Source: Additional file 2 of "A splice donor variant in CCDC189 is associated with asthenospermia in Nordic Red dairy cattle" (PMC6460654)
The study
The authors examine two young Nordic Red bulls whose ejaculates were rejected for artificial insemination because of poor progressive sperm motility (asthenospermia). They compare the bulls' semen with that of normospermic bulls of the same breed and search for a genetic cause.

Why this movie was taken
It is the control half of a pair; the other movie shows semen from an asthenospermic bull. Filmed here are frozen-thawed spermatozoa from a normospermic control bull, one field in a single panel. No fluorescent marker is mentioned for this movie; the image looks like phase contrast, with dark cells on a yellow-brown background. For motility analysis, the paper describes a drop of thawed semen under a coverslip on a 38 °C plate, viewed with a 10x phase contrast objective; whether this movie used exactly that setup is not stated. The bull's genotype, the frame interval and the scale are not given. 132 frames.

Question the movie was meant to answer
How do spermatozoa from a normospermic bull behave after thawing, as a reference for the asthenospermic bulls?

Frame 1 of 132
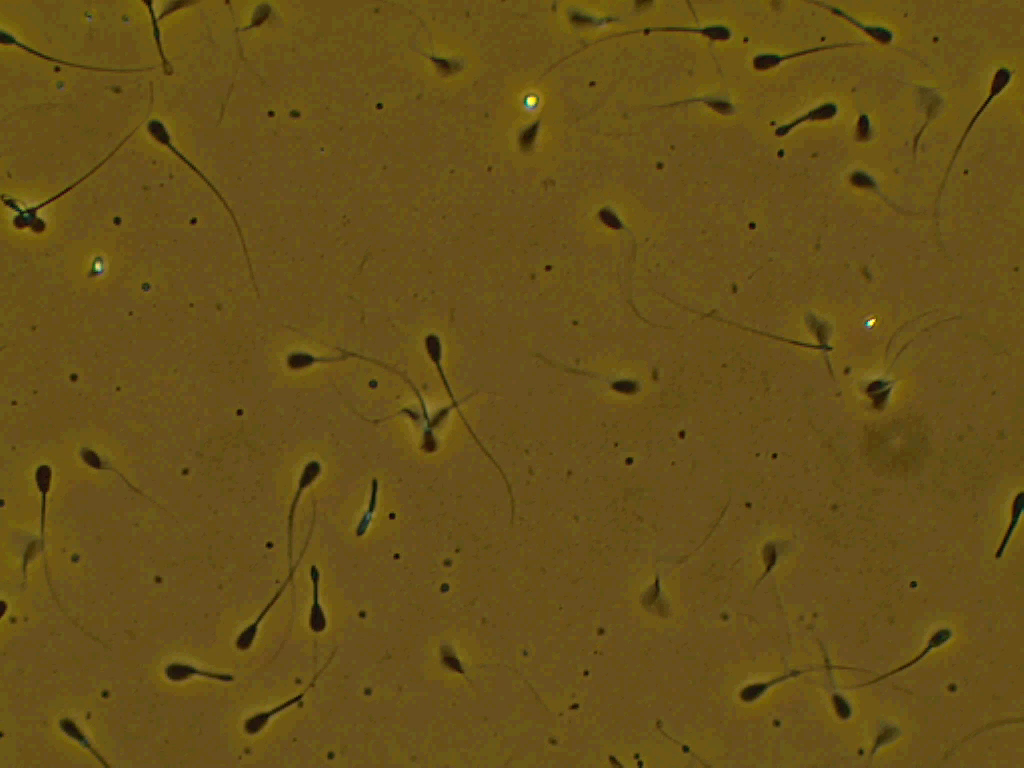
Each cell here is a bull spermatozoon: a flattened head carrying condensed DNA, a mitochondria-packed midpiece, and a long flagellum. In mammalian sperm generally, dynein motors fuelled by ATP slide the axoneme's microtubule doublets against one another, and regulation of that sliding in space and time turns it into bending waves that travel toward the tail tip and push the cell head-first. Freezing and thawing stress the membranes and mitochondria, so even a normospermic sample is expected to contain some immotile cells. The movie asks how many cells still beat and make progress, as a reference for the asthenospermic bulls.

At the start, the sperm are scattered and mostly separate, pointing in many directions, with a few heads gathered in small clusters. Many have oval heads and long, smoothly curved tails, so gross flagellar structure survived thawing in these cells. Others show only a short, thick proximal tail, some ending in a knob, which could mean a folded or coiled flagellum. Faint or smeared tails may be beating, but may equally lie out of focus; crisp tails may be still or merely caught sharply. The small dark round bodies are probably extender particles. One frame cannot show motility, so these are candidates to follow.

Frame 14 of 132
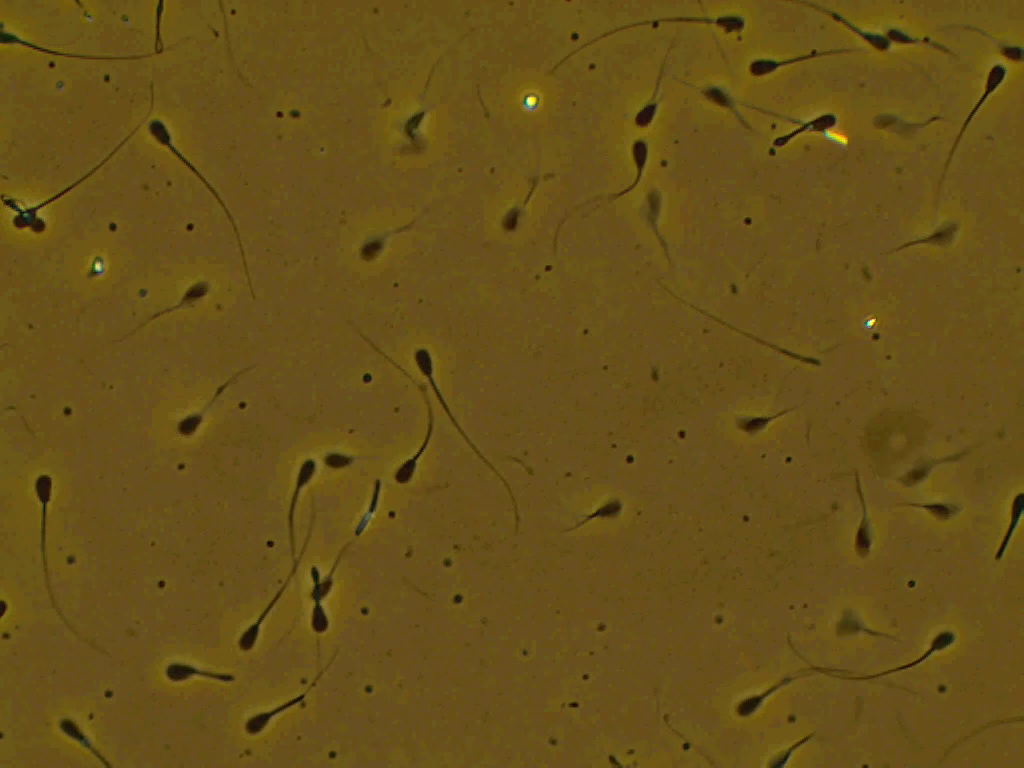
Many of these sperm are swimming actively. The faint or smeared cells of the first frame have moved on, travelling head-first in different directions. One crossed about five head lengths to reach a stationary cell with a short, knobbed tail, while another advanced much less. Still sperm and particles barely shift, so flow cannot explain this. Swimmers' tails change curvature between frames, the expected result of dynein-driven bending, and imply that enough ATP survived thawing.

A second group stays in place with crisp, nearly unchanging tails, including the short-tailed, knobbed cells. Their axonemes are probably inactive or mechanically blocked, perhaps by membrane or midpiece damage, but frames alone cannot say which.

The central and right-hand head clusters were mostly passing swimmers, since they separated. Where they cleared, one flagellum lies still without an evident head, probably detached. One advancing head flashes brightly and then dims, consistent with its flat head rolling about the swimming axis.

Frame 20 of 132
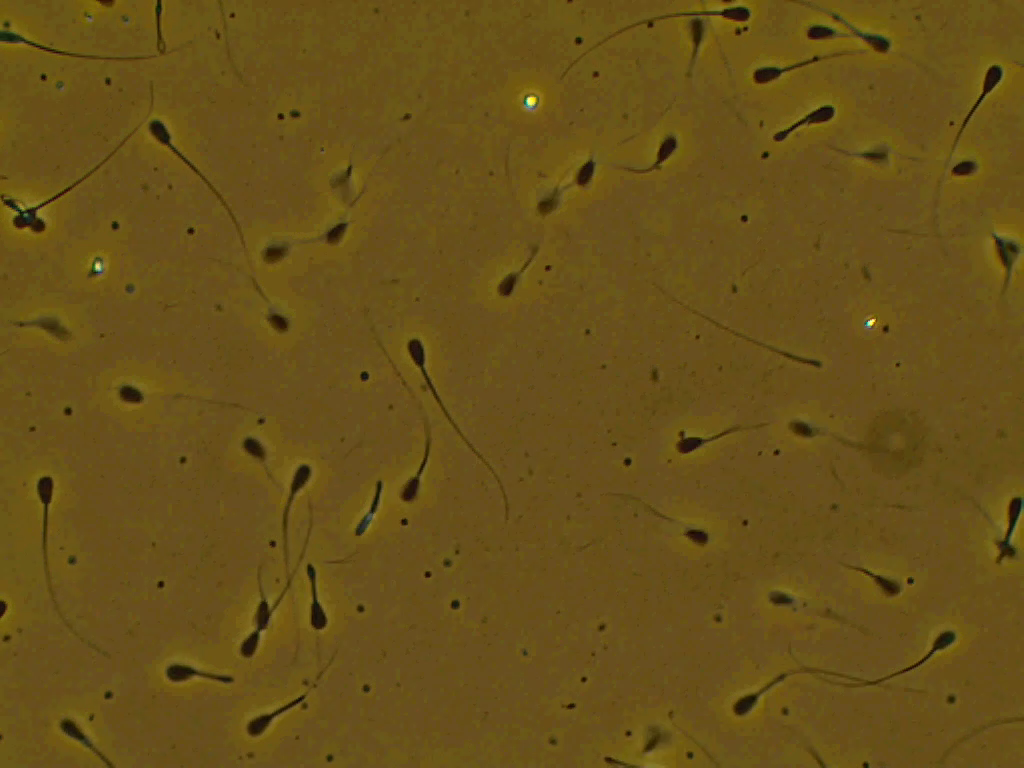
The progressive sperm keep converting flagellar bending into forward travel. Two on the left each cover about three head lengths in these six frames, in opposite directions. One swimmer crosses a still sperm's head and carries on without sticking, while that head shifts slightly, probably nudged or dragged by fluid. Heads zigzag as they advance, as expected when each tail bend swings the head sideways.

Beating and progress are separable. The central sperm's proximal tail goes from curved to nearly straight and back about every three frames, yet its head gains only half a head length. Sparse frame sampling may alias the true beat. This cell adds a motile but poorly progressive group between swimmers and immotile sperm. A short rod-like cell beside it tilts and flashes at frames 15, 16, 18 and 19, just after a swimmer passes, then settles. It shows no bending of its own, so it was probably rocked passively, a flat head turning edge-on.

The upper-right swimmer flashes again, supporting rolling. The apparently headless flagellum stays inert.

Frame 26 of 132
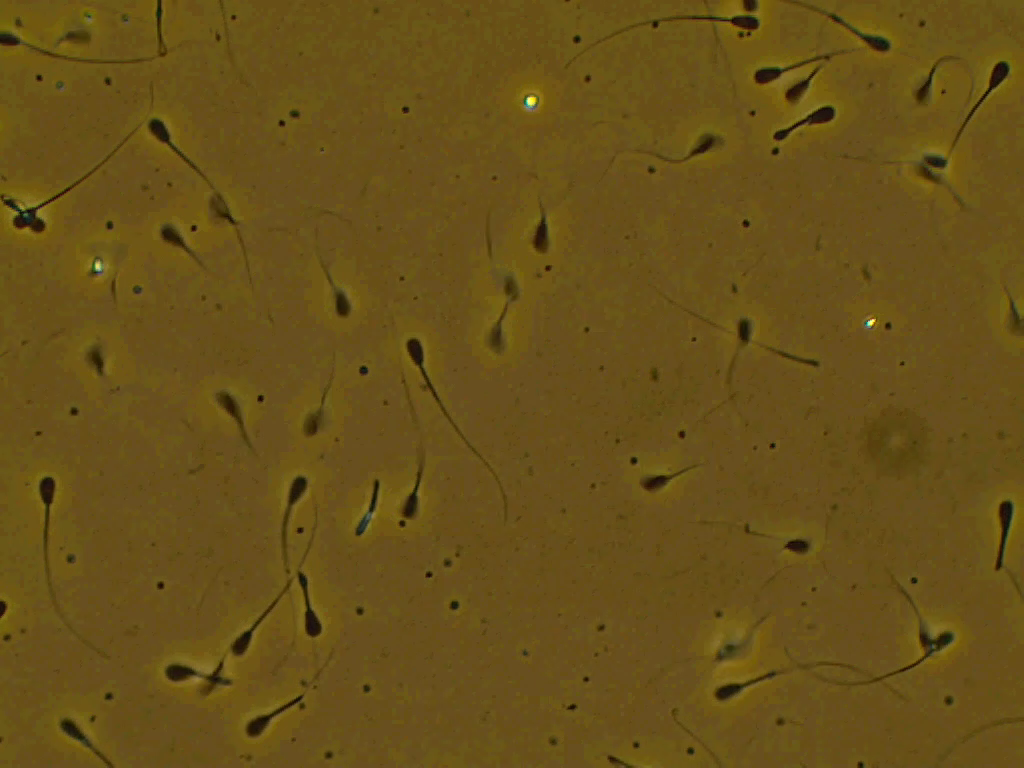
The progressive sperm keep up their speed, so their flagella are turning ATP into sustained travel rather than a brief burst. Several cover about three to four head lengths in these six frames. Two swim in file across a still sperm's tail. A third, heading away from them, zigzags as its head recoils against the bending tail. A neighbour's course curves gently, possibly because its flagellum bends more to one side.

The range is graded: two beating cells gain less than two head lengths, and the central sperm only about half. Its roughly three-frame alternation recurs, so weak progress here is not simply loss of beating; an inefficient waveform or surface drag could explain it.

The head now lying over the apparently headless flagellum belongs to a crossing swimmer, and the flagellum itself does not respond. Elsewhere a swimmer has just met a still sperm's head, while others pass over cells without sticking, so agglutination is not evident.

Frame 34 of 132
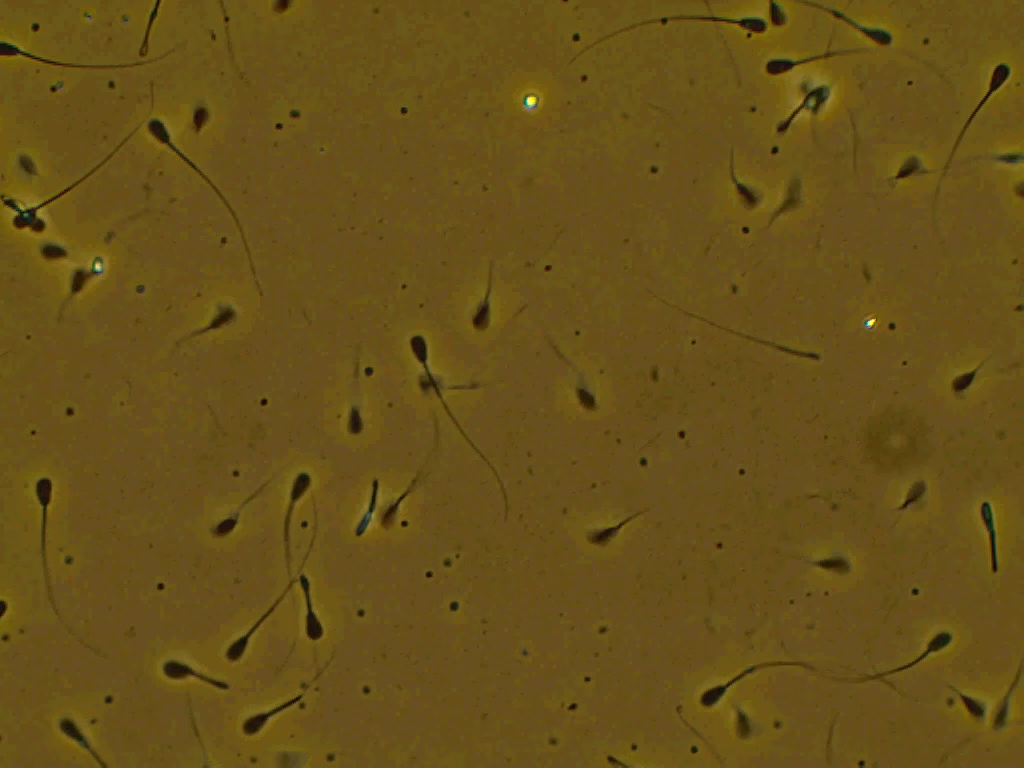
Propulsion shows no decline: swimmers still turn flagellar beating into net travel. One sperm above the detached flagellum covers about two head lengths, while the swimmer that had lain over that flagellum leaves it and covers about five. The flagellum remains headless and motionless, so its axoneme is probably no longer energised or regulated. At left, another sperm zigzags upward by about three head lengths.

Contacts are transient. The swimmer approaching a still head overlaps it for several frames, then emerges on the other side. Another meets the upper head of the crossed group at frames 29–31 and swims off beyond it, so there is still no sign of sticky membranes or agglutination.

At lower right, a sperm that barely travels rocks its head as its tail alternates between straighter and more curved shapes, gaining only about half a head length: its axoneme works, but its progress is restrained. Near the right edge, a short-tailed sperm shifts slightly and its broad head becomes a narrow, bright-edged profile, probably turned passively by a neighbour, which fits a flat head seen edge-on. The central rod-like cell holds its orientation, as expected of an inert cell; the central beating sperm beside it still gains less than one head length.

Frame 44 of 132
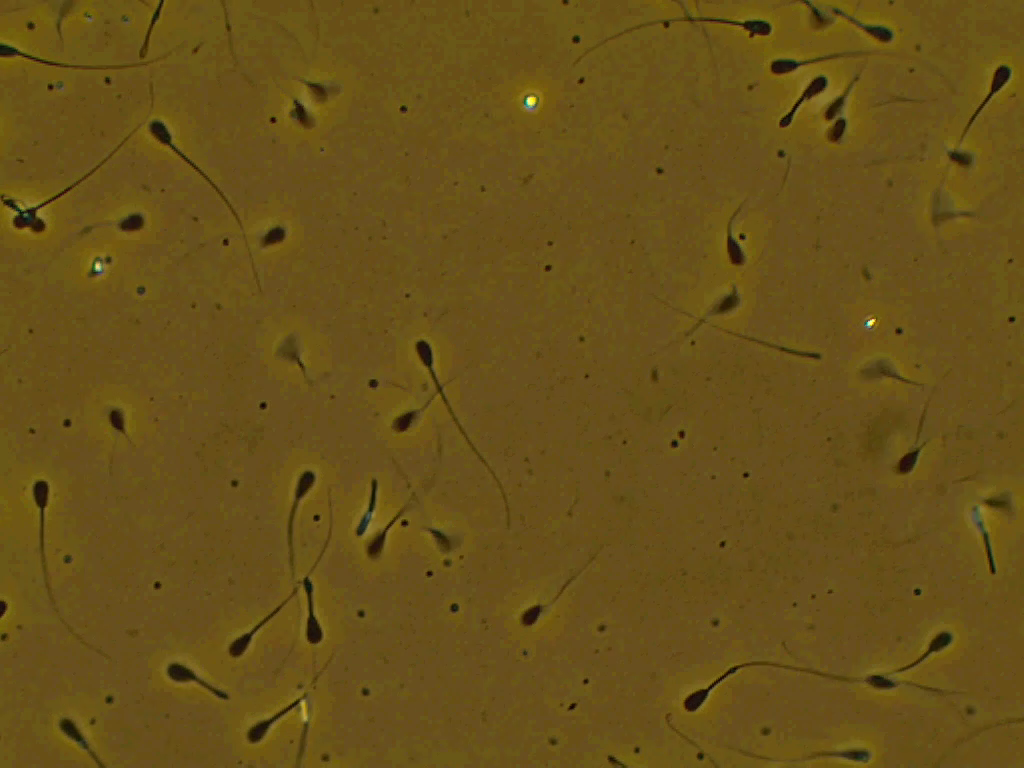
The swimmers keep up their propulsion, but some steer strongly. A sperm left of the crossed still cells swims away from them, then turns through about a right angle. It has now followed nearly a full circle since the first frame, clockwise in this view and about eight head lengths wide. Another curves around from the centre, covering about six head lengths and crossing the headless flagellum, which stays inert. These bends exceed the usual zigzag. The circling cell's flagellum probably beats with a lasting bias to one side: in other bull semen, a small minority of sperm beat asymmetrically in one plane and circle without rolling, while rolling cells progress (PMC8387022), and this head shows no flashes. Drag near the glass could add to the turn. Others hold straighter courses over about four head lengths.

Above the headless flagellum, one sperm alternates its tail bend and head direction and gains only about two head lengths, having itself turned the same way through more than half a circle. It slides past a small dark particle that hardly moves, supporting self-propulsion over flow. The central beating sperm, with its tail sharply hooked midway, gains about one.

The rod-like cell stays put. The short-tailed sperm at the right edge tilts and brightens as a swimmer reaches it, strengthening the passive-nudge reading.

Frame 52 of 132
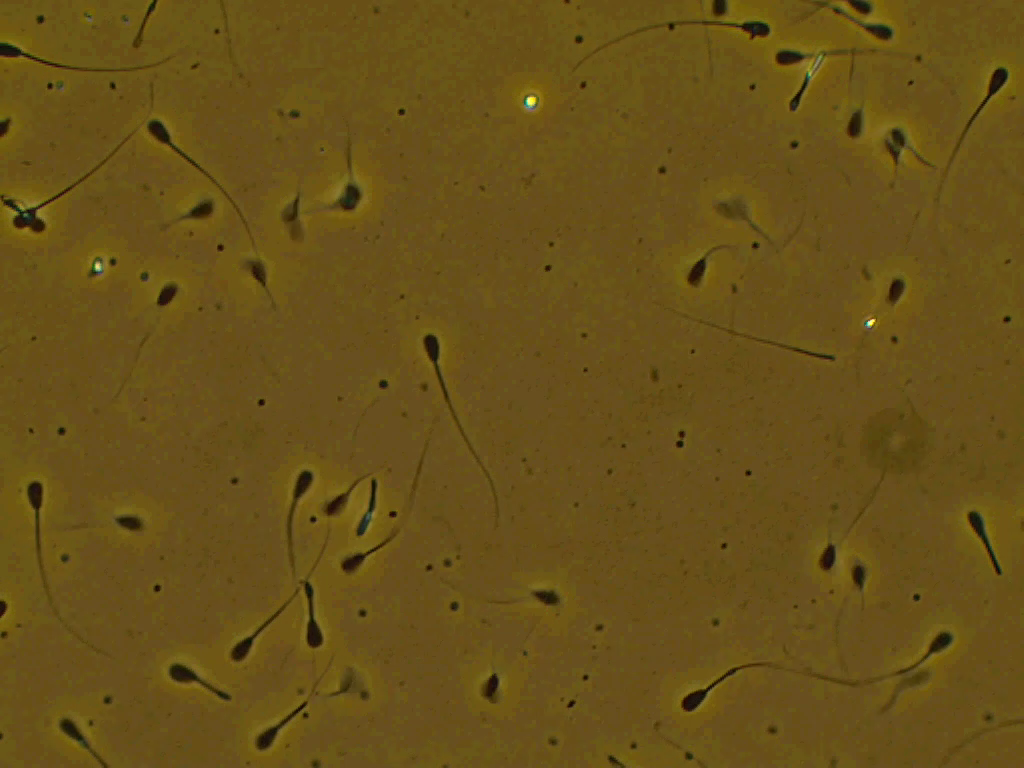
The motile sperm still convert flagellar bending into travel, and a progressive cell now shows the rhythm seen in the weak central one. Heading toward the tail of the long still sperm at upper left, it swings its head left and up about every three frames and gains roughly three head lengths. The central sperm gains about one. If their sampled rhythms reflect similar true beats, the difference lies more in waveform or drag than in beat rate, though aliasing remains possible.

Nearby, one swimmer covers about five head lengths on a gentle curve. Farther up, two descending cells meet a third; their heads crowd together, then separate, again without lasting adhesion.

The short-tailed sperm at the right edge returns to a broad, dark profile after its neighbour leaves, while a knobbed cell at upper right turns narrow and bright. Both probably rotate passively. The headless flagellum drifts slightly without bending, as expected of an inert body dragged by fluid.

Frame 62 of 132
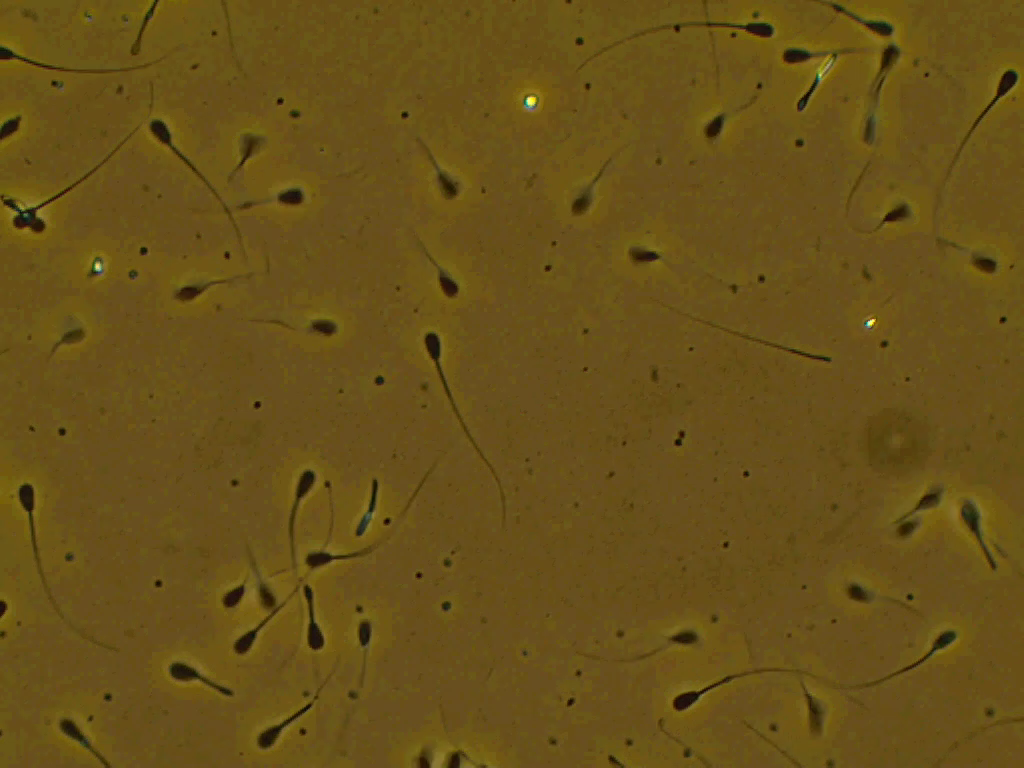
The swimmers' axonemes keep driving fast, directed travel, and a four-cell encounter shows how little contact disturbs it. Around the distal tail of the long still sperm, two swimmers meet head to head, overlap briefly, then slip past in opposite directions, ending about five to six head lengths from where they began. Just above, one heading rightward crosses another heading upward and both continue. The membranes therefore show no lasting adhesion here, although cells passing at slightly different depths might barely touch.

Below the central group, an advancing head turns narrow and bright twice, with a broader, fainter phase between. Because it also moves forward about two head lengths, active rolling or rocking of a flat head fits better than passive tilting. Flashes alone do not prove full turns, since in mouse sperm aborted rolls also give such signals (PMC4354980).

The central sperm advances only slightly more than one head length, but its head has swung round to point sideways while its tail hooks strongly to one side. This favours an asymmetric waveform wasting thrust on turning, with surface drag still possible. Its neighbour above the inert headless flagellum also remains slow, gaining about two, and has by now turned clockwise through roughly 300°. Its head stays broad and dark, without flashes, so it probably beats to one side without rolling.

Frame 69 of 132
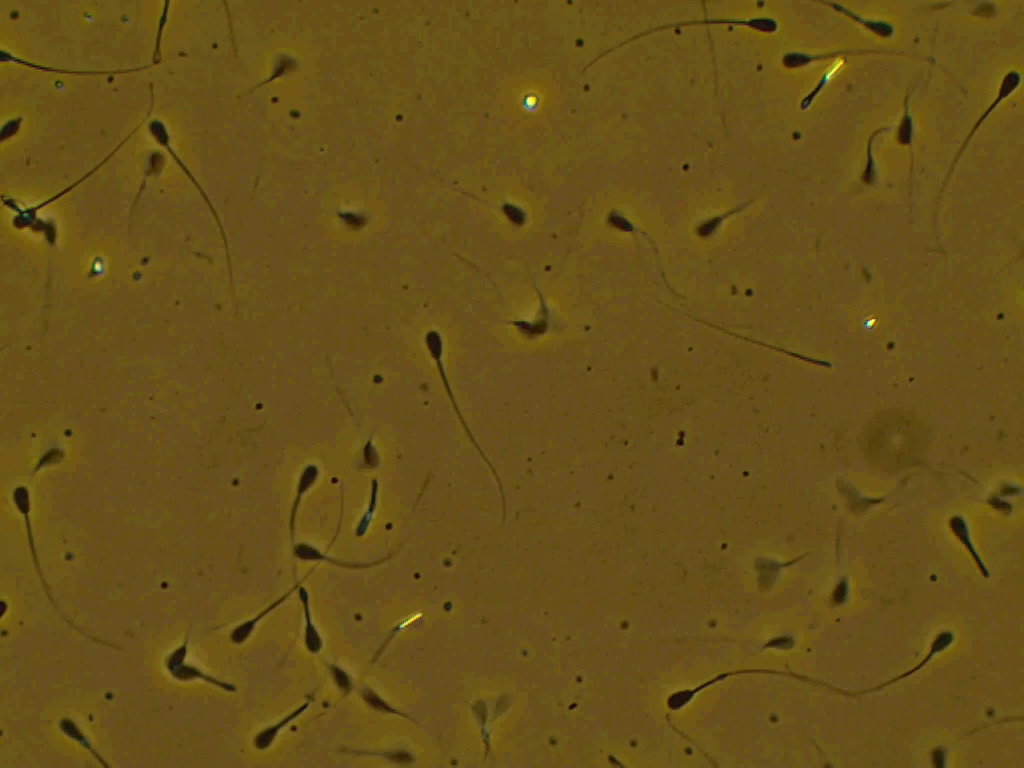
The swimmers' flagella are redirecting cells as well as propelling them. One sperm left of the long-tailed central still cell swings from rightward to downward within a frame or two, then holds the new course, covering about five head lengths overall. This is the same sperm that circled left of the crossed group, now about halfway through a second clockwise circuit. The turn therefore belongs to a persistently one-sided beat, taken in uneven steps, rather than to a brief steering signal; drag near the glass could contribute.

Contact again rarely stops them. A swimmer in the crossed central group passes over a still sperm's head and carries on, while its neighbour has only now reached a knobbed still cell. Two converging swimmers overlap at the heads in the last frame, so neither of these encounters can yet be judged for adhesion.

Below that group, the flashing sperm brightens repeatedly while its axis swings, yet it gains only about two head lengths. Its axoneme is evidently active, but much motion goes into rolling or wobbling. At upper right, a slow sperm curls its tail into a deep hook at frames 62, 64 and 67. The central beating sperm, now lying across the crossed group, changes tail curvature with almost no advance, and the headless flagellum stays inert.

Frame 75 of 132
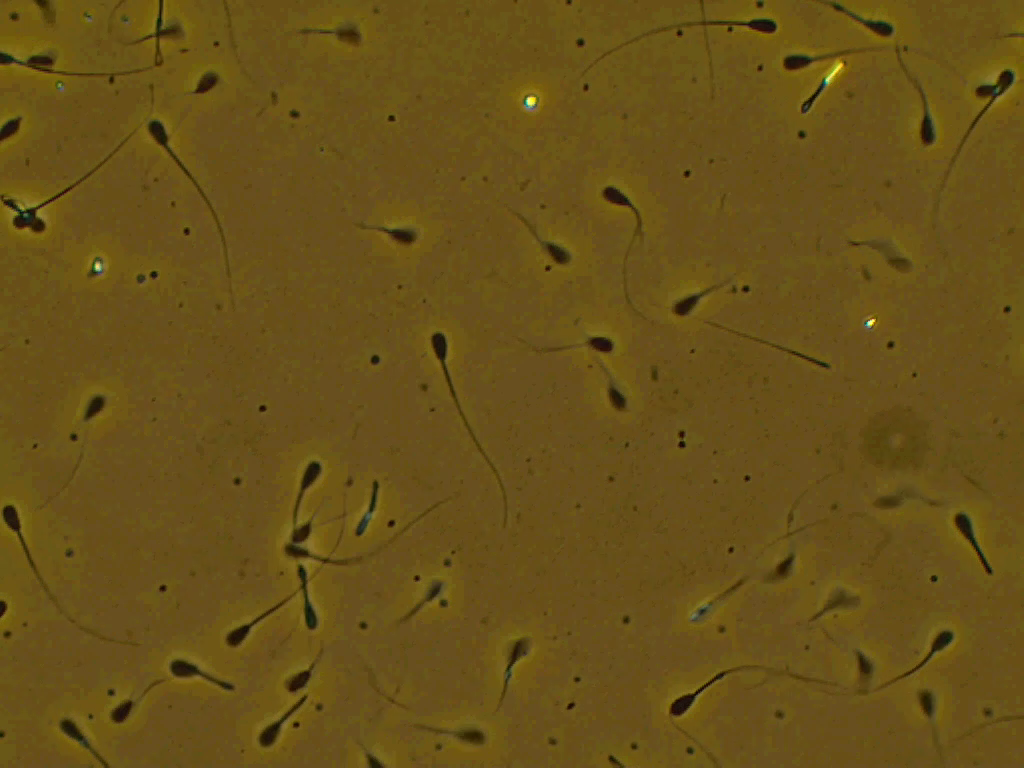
The swimmers pull free of both contacts left open in the last note, so there is still no lasting adhesion among them. The two that overlapped at the heads part within a few frames and end about four head lengths apart, while the one at the knobbed still cell passes it and swims on. The central pair that crossed at frame 69 travels close together, then diverges.

The central beating sperm now lies crosswise over the crossed group, where its neighbours are still. It swings its tail between strongly curved and nearly straight, roughly every three frames, yet its head shifts only about half a head length. Its axoneme is active, so surface drag or the cells it lies on probably hold it back. The circling sperm, heading down and left on its second circuit, has just reached that head.

The flashing sperm brightens on alternate frames, then misses the next expected flash, and gains only one to two head lengths. That fits active but unsteady rolling. The slow sperm above the inert flagellum gains only about one head length while closing its own clockwise circle near where it started. A different, faster swimmer approaches the flagellum over about three.

